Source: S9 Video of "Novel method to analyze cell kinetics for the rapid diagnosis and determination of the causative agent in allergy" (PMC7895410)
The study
The authors test an allergy assay (HiSAT) in which human granulocyte-rich blood cells from volunteers without allergy are filmed in a gradient made from a subject's serum, or from medium in which the subject's lymphocytes were cultured with a suspected allergen.

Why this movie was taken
It belongs to a series (S6-S10) comparing doses of cedar pollen extract. Here the supernatant comes from lymphocytes of a subject with cedar pollen allergy, symptom-free at sampling, cultured for 48 h with 50 μg/ml extract. Single panel from an EZ-TAXIScan chemotaxis chamber under a microscope; no fluorescent marker is described, and the meaning of any colour tint is not stated. Cells are loaded in the lower well and the supernatant is added to the upper well, with a gradient 250 μm long and an observation space 4 μm deep. Images were recorded every 2 min; the movie's 25 frames carry no visible clock, so its exact time span is unsure. No scale bar.

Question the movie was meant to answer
How do the granulocyte-rich cells behave in a gradient of this supernatant, in shape, position and movement over time?

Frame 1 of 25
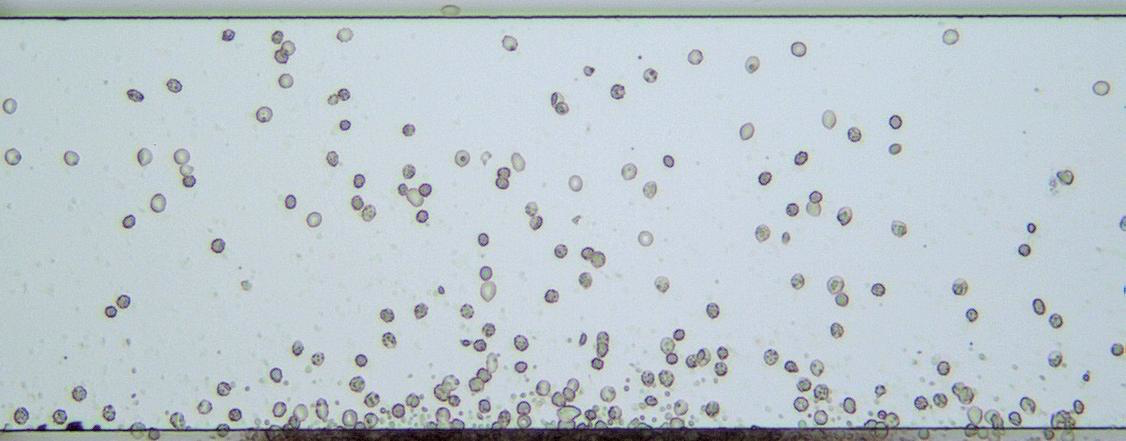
Granulocytes, mostly neutrophils in blood, are built to crawl toward inflammatory signals: receptors read a chemoattractant gradient, actin pushes out a leading edge on the side facing the source, and myosin retracts the rear. Here cells from a non-allergic donor act as living sensors. They sit in a 4 μm slit, shallow enough to hold them nearly in one plane, between the well where they were loaded and the well holding supernatant from the allergic subject's pollen-stimulated lymphocytes. If those lymphocytes released attractants or activators, the granulocytes should polarise and migrate up the gradient, or change shape without directed travel.

At this moment hardly any granulocyte has entered the channel; most are probably still in the dense crowd at the loading well. The many round cells scattered as far as the source edge are about 7 μm across, the size of red cells, so they are probably red cells carried in when the chamber was loaded. Some are dark and textured, as crenated red cells are, and others pale, smooth and oval. Tiny particles near the loading edge may be platelets or cell fragments. This frame is the baseline against which shape change and net displacement can be judged.

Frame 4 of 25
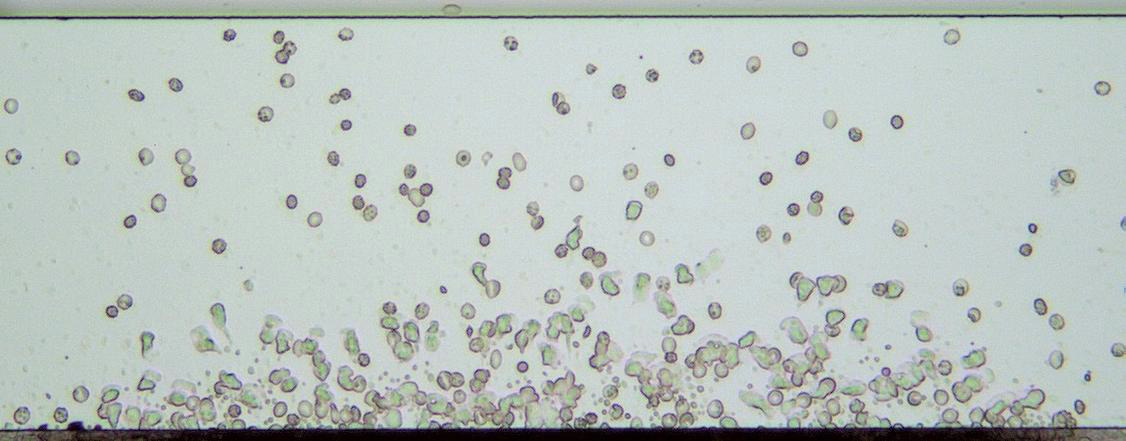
The granulocytes have switched on their motility machinery and are crawling out of the loading well toward the supernatant. Irregular, flattened cells with thin ruffled margins first become obvious near the loading edge in frame 2, then multiply; the leaders are now about halfway across. If frames are 2 min apart, that front advanced roughly 20 μm/min, fast but plausible for neutrophils. Some cells trail a narrow tail toward the loading well, as expected when actin drives the front and myosin retracts the rear.

Meanwhile the round cells scattered ahead have barely moved: most shift by less than 1 μm per interval, with no common drift. That argues against bulk flow carrying the migrants, and fits passive red cells.

Lymphocyte-released chemokines such as IL-8 could be the attractant, but random crawling out of a crowded edge would also spread cells this way, so directed chemotaxis is likely rather than proven.

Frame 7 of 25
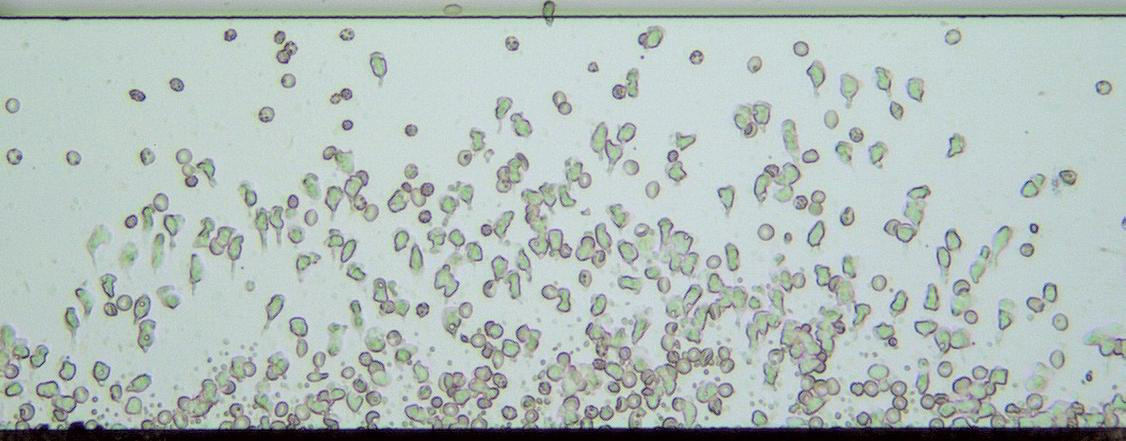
The granulocytes are now migrating as a broad, polarised wave up the channel toward the supernatant, with leaders close to the far edge. The front has kept a fairly steady pace, about 20 μm/min if frames are 2 min apart. One elongated cell newly at the far edge may be the first to complete the crossing. Recruitment continues behind them, including along a stretch of loading edge that was almost empty.

Many migrants have a broad front toward the supernatant and a narrow tail toward the loading well, consistent with actin-driven protrusion and myosin-driven rear retraction, though faint smears beside some cells may be image blending. Leaders keep this heading in open space, well beyond the crowd, which favours chemotaxis over random spreading. Persistent crawling away from the edge is not fully excluded, and the attractant remains unidentified.

Most round cells ahead still hold their places as migrants pass, so the wave is active crawling rather than flow.

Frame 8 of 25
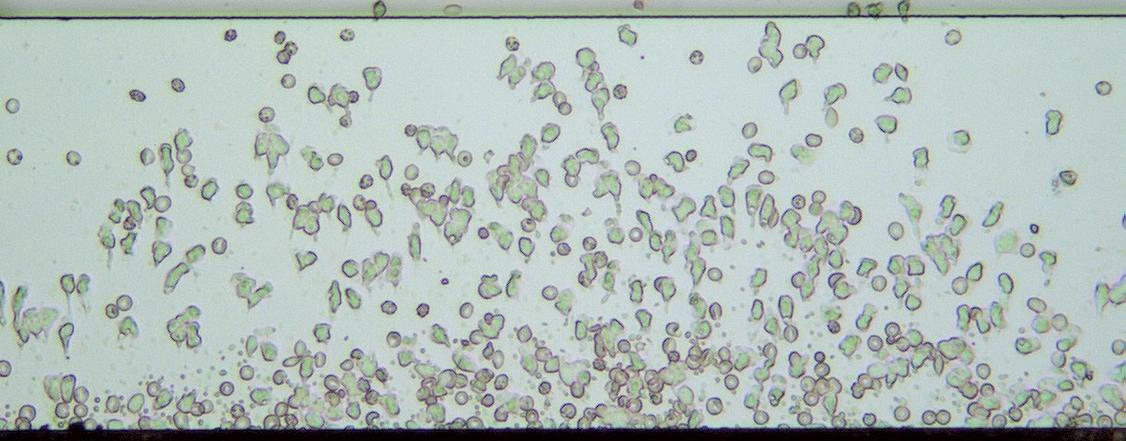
The wave's leading granulocytes are now finishing the crossing: at least four new cells sit at or beyond the far edge. Three lie close together just ahead of where a group of leaders was one frame ago, and another lies directly ahead of a lone tailed leader. If so, they kept the earlier pace of roughly 20 μm/min. This supports my reading of the first cell there as a completed crossing; that cell has since left its place.

The main body has followed into mid-channel, where many cells still carry a trailing tail toward the loading well, so front-rear polarity persists. More migrants also travel in touching groups. Neutrophils elsewhere can recruit neighbours with released LTB4, but crowding or overlapping images could explain these contacts.

Most isolated round cells ahead keep their positions, again arguing against flow. Continued travel right to the source side strengthens the case for chemotaxis, though the attractant remains unknown.

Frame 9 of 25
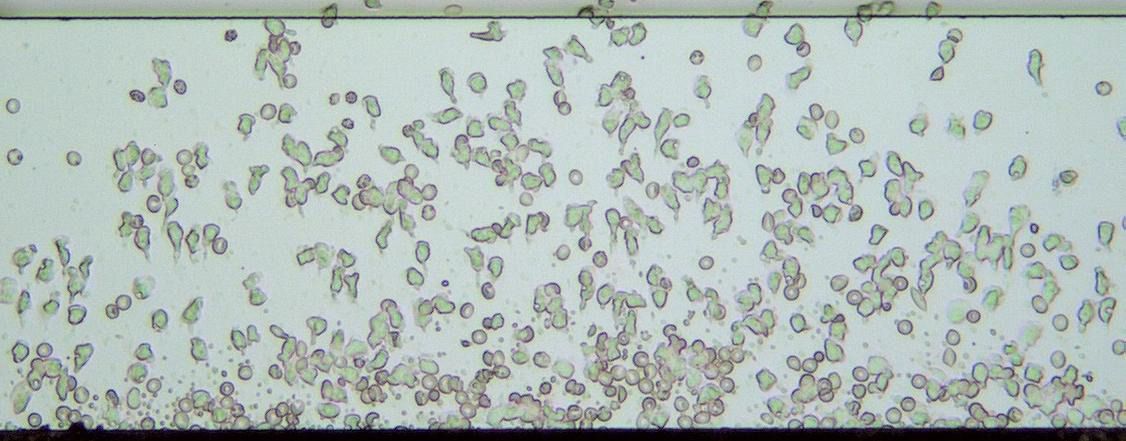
The granulocyte wave is moving from first arrivals to sustained delivery at the source side. About ten irregular cells now lie at or just short of the far edge, up from about four. A tight group of leaders seems to have advanced to just below that edge, and a lone tailed cell has advanced a similar distance, about 17 μm/min if frames are 2 min apart. With no obvious slowing, the actin-myosin cycle probably keeps running.

Behind them, the main body has moved toward the source with many tails still pointing back, while more irregular cells leave the loading edge, so recruitment is not exhausted. Some migrants deviate: one near the source lies almost parallel to the edge, perhaps turning or sampling a locally weaker gradient.

Most round cells remain in place, but a few in crowded paths have shifted or disappeared, probably pushed or overlapped by migrants in the shallow slit. The overall heading still favours chemotaxis over flow.

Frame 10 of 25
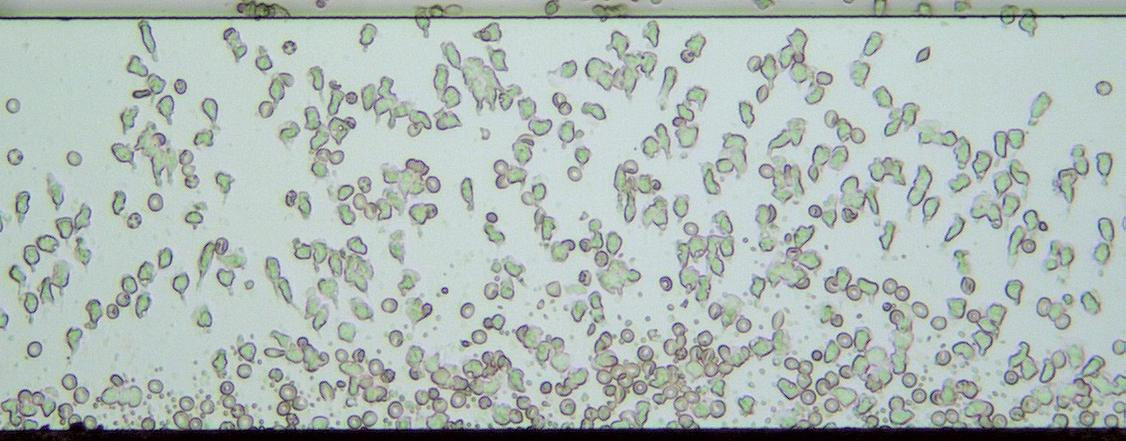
The granulocytes are still arriving at the source side, and the wave is now spread across the whole channel, with nearly half of the granulocyte area in the half nearer the source. In the same series' control without pollen extract, granulocytes also crawl, but at this frame only about 7% of a much smaller population has passed halfway, so this supernatant adds a strong recruiting activity. More cells lie just beyond the far edge, including a row directly ahead of the tight leader group from the last frame. The lone tailed leader probably reached the edge too, at about 14 μm/min if frames are 2 min apart; one cell does not establish slowing.

Many migrants still trail tails toward the loading well, so front-rear polarity persists. Near the source, several touching cells form one broad patch with separate tails behind it. Each probably keeps its own actin front and contracting rear; crowding or LTB4 relay could explain the grouping.

Isolated round cells hold their places as migrants pass, again arguing against flow. Irregular cells still leave the loading edge, but round, unresponsive cells make up more of what remains there, suggesting the responsive pool is being drawn down.

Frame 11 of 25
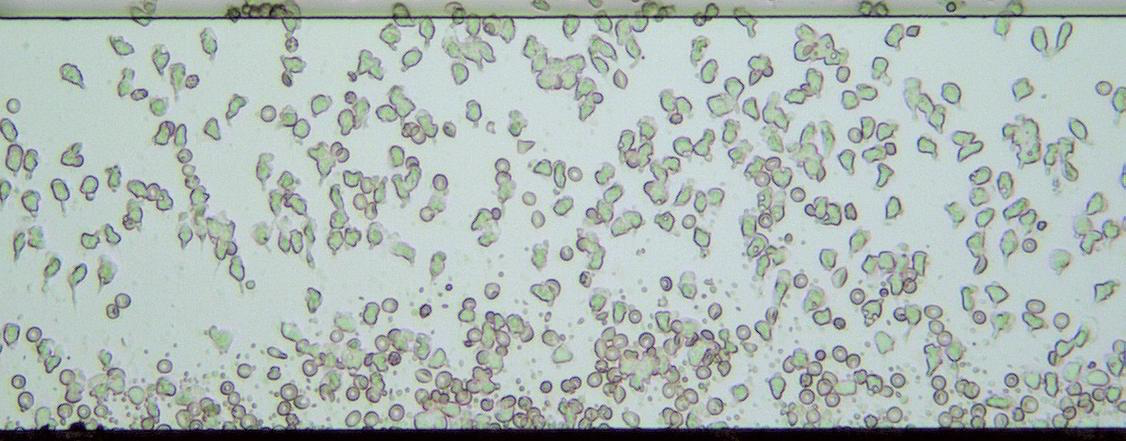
The granulocyte wave is separating from its source population: its trailing cells have moved into mid-channel, leaving a thinly populated band between them and the crowd at the loading edge, clearest toward one side. Cells at the back still trail thin tails toward the loading well, so they keep front-rear polarity. New recruits are therefore too few to fill the space, supporting my reading that the responsive pool is shrinking, although irregular cells remain among the round ones.

Ahead, more granulocytes lie at or just beyond the far edge. The broad touching patch near the source seems to have moved about 12 μm/min if frames are 2 min apart, but crowding makes this match tentative. Some migrants show faint ruffles toward the source, as actin-driven protrusion would produce.

Several isolated round cells hold position, while a pale pair in the migrants' path has left its place. Nearby lemon-shaped and triangular pale cells are probably red cells pushed and deformed by passing granulocytes, not additional responders.

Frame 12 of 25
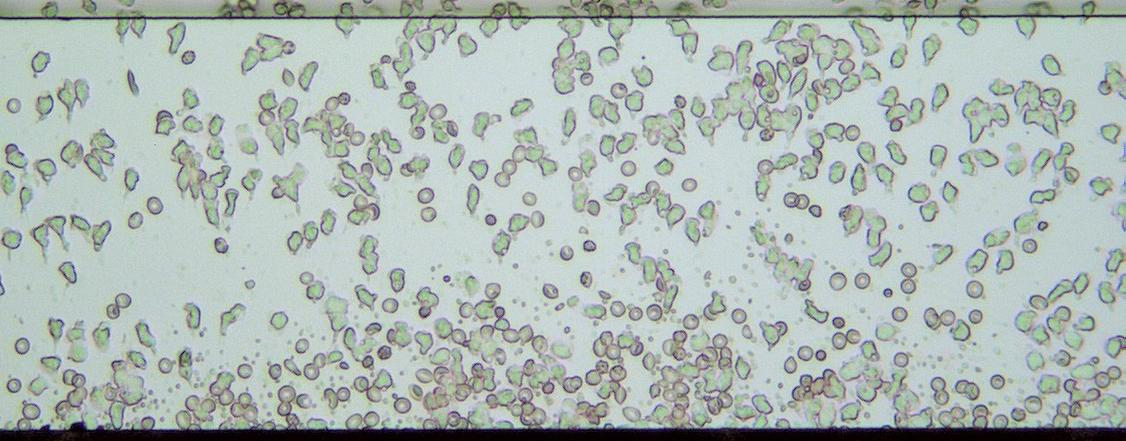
The granulocytes continue up the gradient while a second, sparser group enters behind them, so recruitment has not ended. Irregular cells, some with tails, now occupy the band just ahead of the loading edge, and touching files of cells stretch from the crowd into mid-channel. This tempers my last note: the responsive pool is smaller, but it still supplies the channel. Late starters may have been slower to polarise or trapped behind round cells.

The former rear rank at one side has advanced about 11–14 μm/min, if my matches and the 2 min interval are right. One spread cell or close group there has a thin ruffled margin toward the source and a narrow tail behind, fitting actin protrusion and myosin retraction. At the far edge, more granulocytes lie just beyond the boundary.

A round pair near the rear has barely moved, again arguing against flow, while another round cell is now a crescent against a migrant, supporting passive deformation by passing granulocytes.

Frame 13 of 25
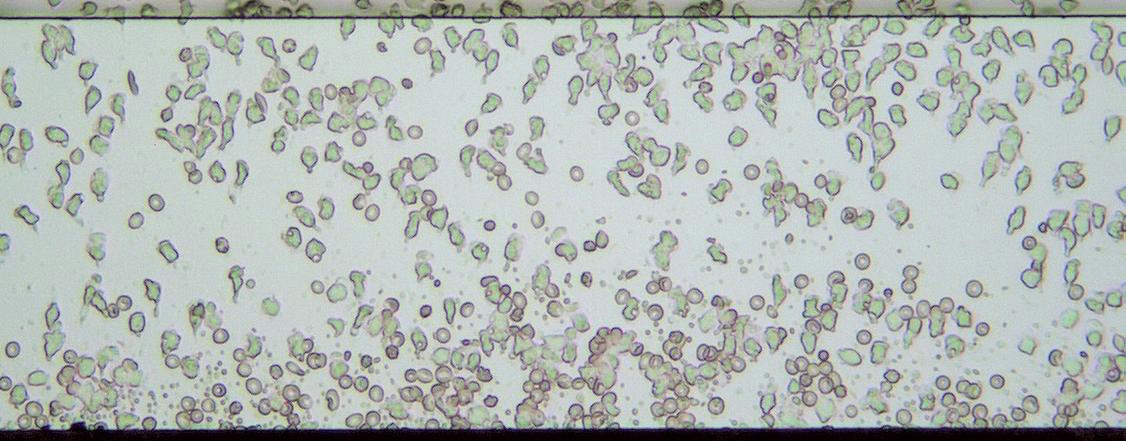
The granulocytes keep climbing toward the supernatant, and the later group is now migrating much as the first did. A file of touching cells that trailed in mid-channel has advanced into a cluster of round cells, at roughly 17–20 μm/min if I have matched it correctly and frames are 2 min apart. A looser neighbouring group moved about 15 μm/min. Late starters are therefore not clearly slower once moving, so their delay probably reflects slow activation or obstruction at the edge. The files loosen and rearrange as they go, suggesting independently crawling cells with only transient contacts. The main body has packed closer to the source, leaving mid-channel sparser, while irregular cells still emerge among the round ones at the loading edge.

Near the source, a few granulocytes now show a small, round, dark body within their outline. Similar dark red cells lie loose beside them, so these may be red cells being wrapped or swallowed, though a red cell lying over a flattened granulocyte would look alike.

Several isolated round cells hold position, but one of a touching pair in the file's path has left its place, probably pushed aside, which fits contact rather than flow.

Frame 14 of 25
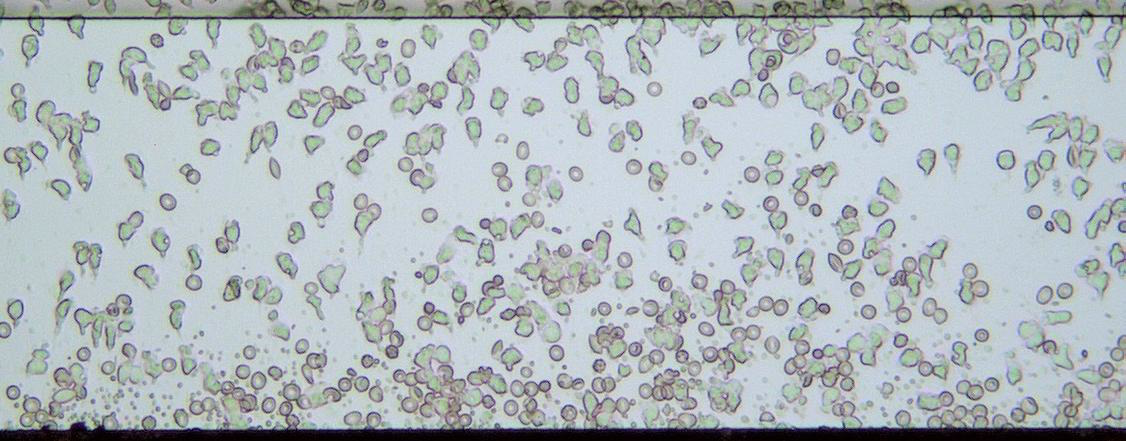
The granulocytes are still climbing, but near the source some seem to have stopped to swallow red cells. Two dark bodies there now each sit inside a sharp, clear ring within a granulocyte, as a particle in a phagosome would. A third granulocyte, which held a dark body one frame ago, now has a pale, round vacuole about 10 μm wide in the same place; a red cell that lysed after uptake could leave that, but overlap and fluid uptake remain possible. Neutrophils elsewhere can ingest red cells, and their CR1 receptor can react with complement C3b on the red-cell surface (PMC9834606).

Elsewhere migrants push passive cells. At one side, a round cell with a migrant directly behind it in the last frame has moved about 18 μm toward the source, while a small dark cell beside it barely moved. That fits pushing in the shallow slit rather than flow.

Two migrants in open space show broad fronts and narrow rear tails, so they keep their polarity without neighbours. A nearly round cell near them is probably a granulocyte that has briefly lost its polarity.

Behind them, a fresh rank of tailed cells has left the loading edge, again showing prolonged recruitment, and more granulocytes crowd at and beyond the far edge.

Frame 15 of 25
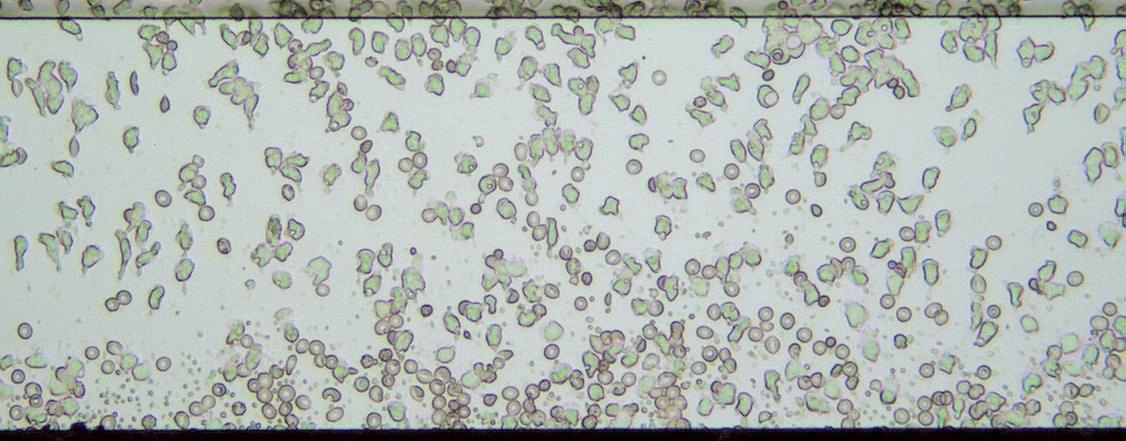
The granulocytes keep moving up the gradient, mostly by steering around passive cells and only sometimes displacing them. A tailed migrant that was pressed behind a round pair has crawled past it, covering about 30 μm (roughly 15 μm/min at 2 min per frame if matched correctly), and left the pair in place. Elsewhere, a round cell partly wrapped by a granulocyte has shifted about 10 μm toward the source and now abuts its stationary neighbour. Several untouched round cells have not moved, again ruling against flow.

Near the source, the granulocyte with the pale vacuole has moved less than about 2 μm in this interval and has no tail, so it has stopped while its neighbours crawl. Close by, where a ringed dark body lay one frame ago, a granulocyte cluster now holds a second pale vacuole, consistent with an engulfed red cell losing its contents; the other ringed body persists.

Separate migrants have come together into a side-by-side row of four, some with tails pointing back, so each probably keeps its own actin front and contractile rear.

Toward one side, the later group has moved on and left an almost empty band behind it. Recruitment is fading there, while irregular cells still emerge elsewhere.

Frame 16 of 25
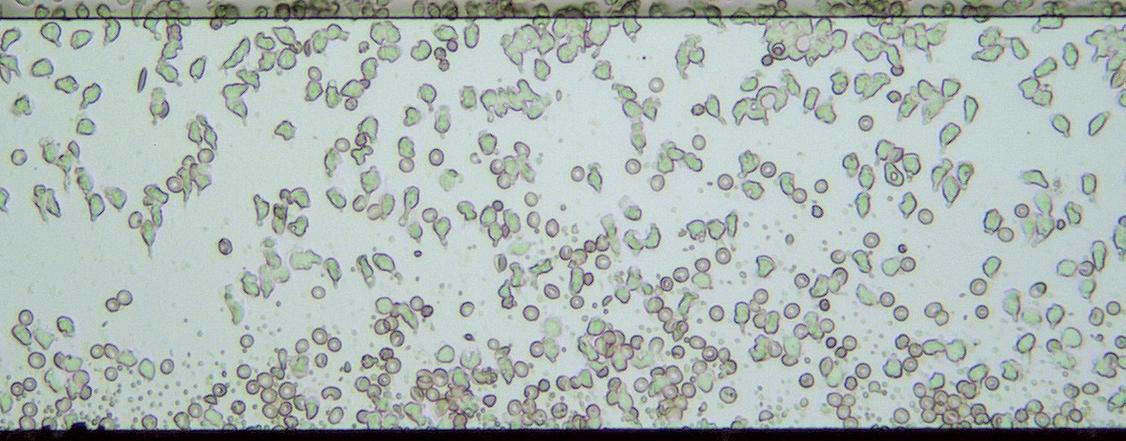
The granulocytes keep moving toward the supernatant, and a migrant passing a red cell gives a clear view of how passive cells recover. In mid-channel, a dark crescent pressed against a granulocyte one frame ago is now a round cell in almost the same place, with irregular cells just ahead of it. Partial covering could contribute, but an elastic red cell springing back after the granulocyte leaves is likely, supporting my earlier reading of passive deformation. Other isolated round cells stay put.

The side-by-side row has probably advanced about 25 μm, but obliquely and in a rearranged, partly overlapping form, so its cells were not moving as a fixed unit.

Near the source, one dark body remains inside its clear ring and has moved only about 4 μm, and two pale vacuoles persist, one of them in the stalled granulocyte, which tailed cells are now touching. Bodies held this long argue for engulfment rather than chance overlap, and these granulocytes are not keeping up with the wave.

Toward one side, the later group has climbed roughly 27 μm (about 13 μm/min at 2 min per frame), widening the empty band behind it. Only a few irregular cells follow there, consistent with fading recruitment, while granulocytes pack more densely near the source.

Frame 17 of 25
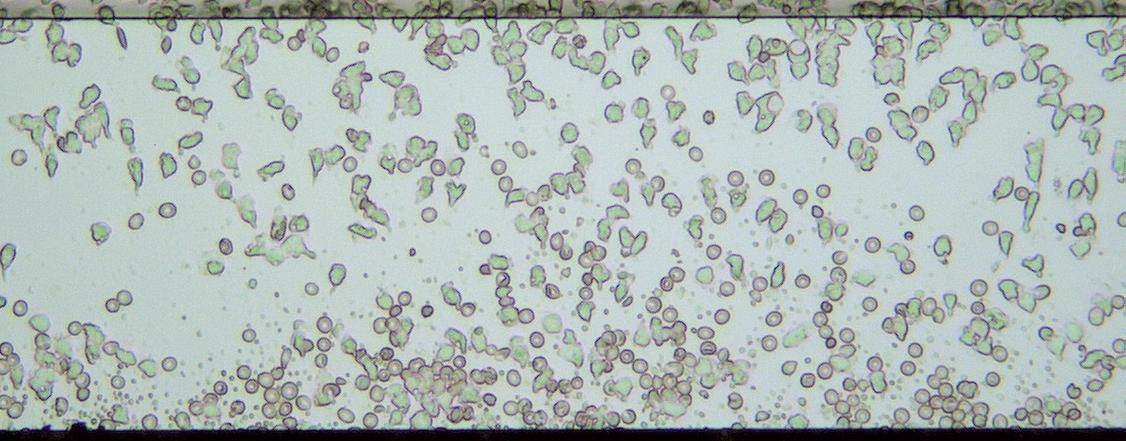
The granulocytes are now leaving the channel at the source side about as fast as others arrive: the packing just short of the far edge no longer rises, while the crowd beyond it keeps thickening. The earlier packing was therefore probably a passing queue rather than an arrest, though cells cannot be tracked individually through it. The vacuole-bearing granulocyte near the source is an exception and still lags.

In mid-channel, one migrant has two lobes facing the source and a single tapered rear. This suggests competing actin protrusions; in neutrophil-like cells forced to split their front, one leading edge wins and the cell commits to it late (PMC10150694). A wedge-shaped neighbour keeps a single front and narrow tail.

A pair of passive round cells is hidden or squeezed where migrants have arrived on top of it. A dark, distorted body pinched between the granulocytes is probably one of the two, consistent with squeezing in the shallow slit. Other round cells stay fixed, though a few seem to have shifted slightly toward the loading well, against the migration, so bulk flow toward the source still looks unlikely.

Irregular cells still emerge from a loading crowd dominated by round cells, so recruitment continues but thins.

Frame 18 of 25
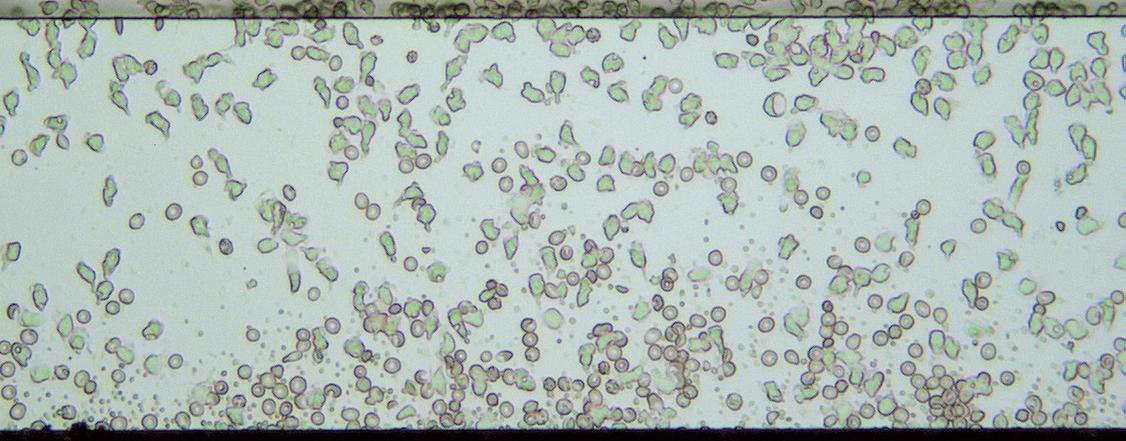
The granulocytes are still climbing, and this interval shows that the red cells in their path are squeezed and released rather than carried away. In mid-channel, the round pair that migrants had covered is visible again close to its old place, round once more, now that they have passed; elastic recoil of the membrane skeleton would restore its shape. A nearby round cell shows the opposite phase, now a crescent pinched between two granulocytes, one with a tail still pointing toward the loading well. Another has shifted about 9 μm sideways against a stationary neighbour, which fits local pushing rather than flow.

Near the source, the vacuole-bearing granulocyte has rounded up, with its cytoplasm pressed into a crescent around the vacuole and no tail. It has moved only a few micrometres since the vacuole appeared, so the load may have cost it its front-rear polarity, or it may be a damaged cell.

The two-lobed migrant may now be an elongated cell with one front and a trailing rear, as expected if one actin protrusion won, but the match is tentative.

At one stretch of the source edge, granulocytes have bunched again, so the queue probably refills as cells leave. Irregular cells among the round ones at the loading edge show recruitment is not finished.

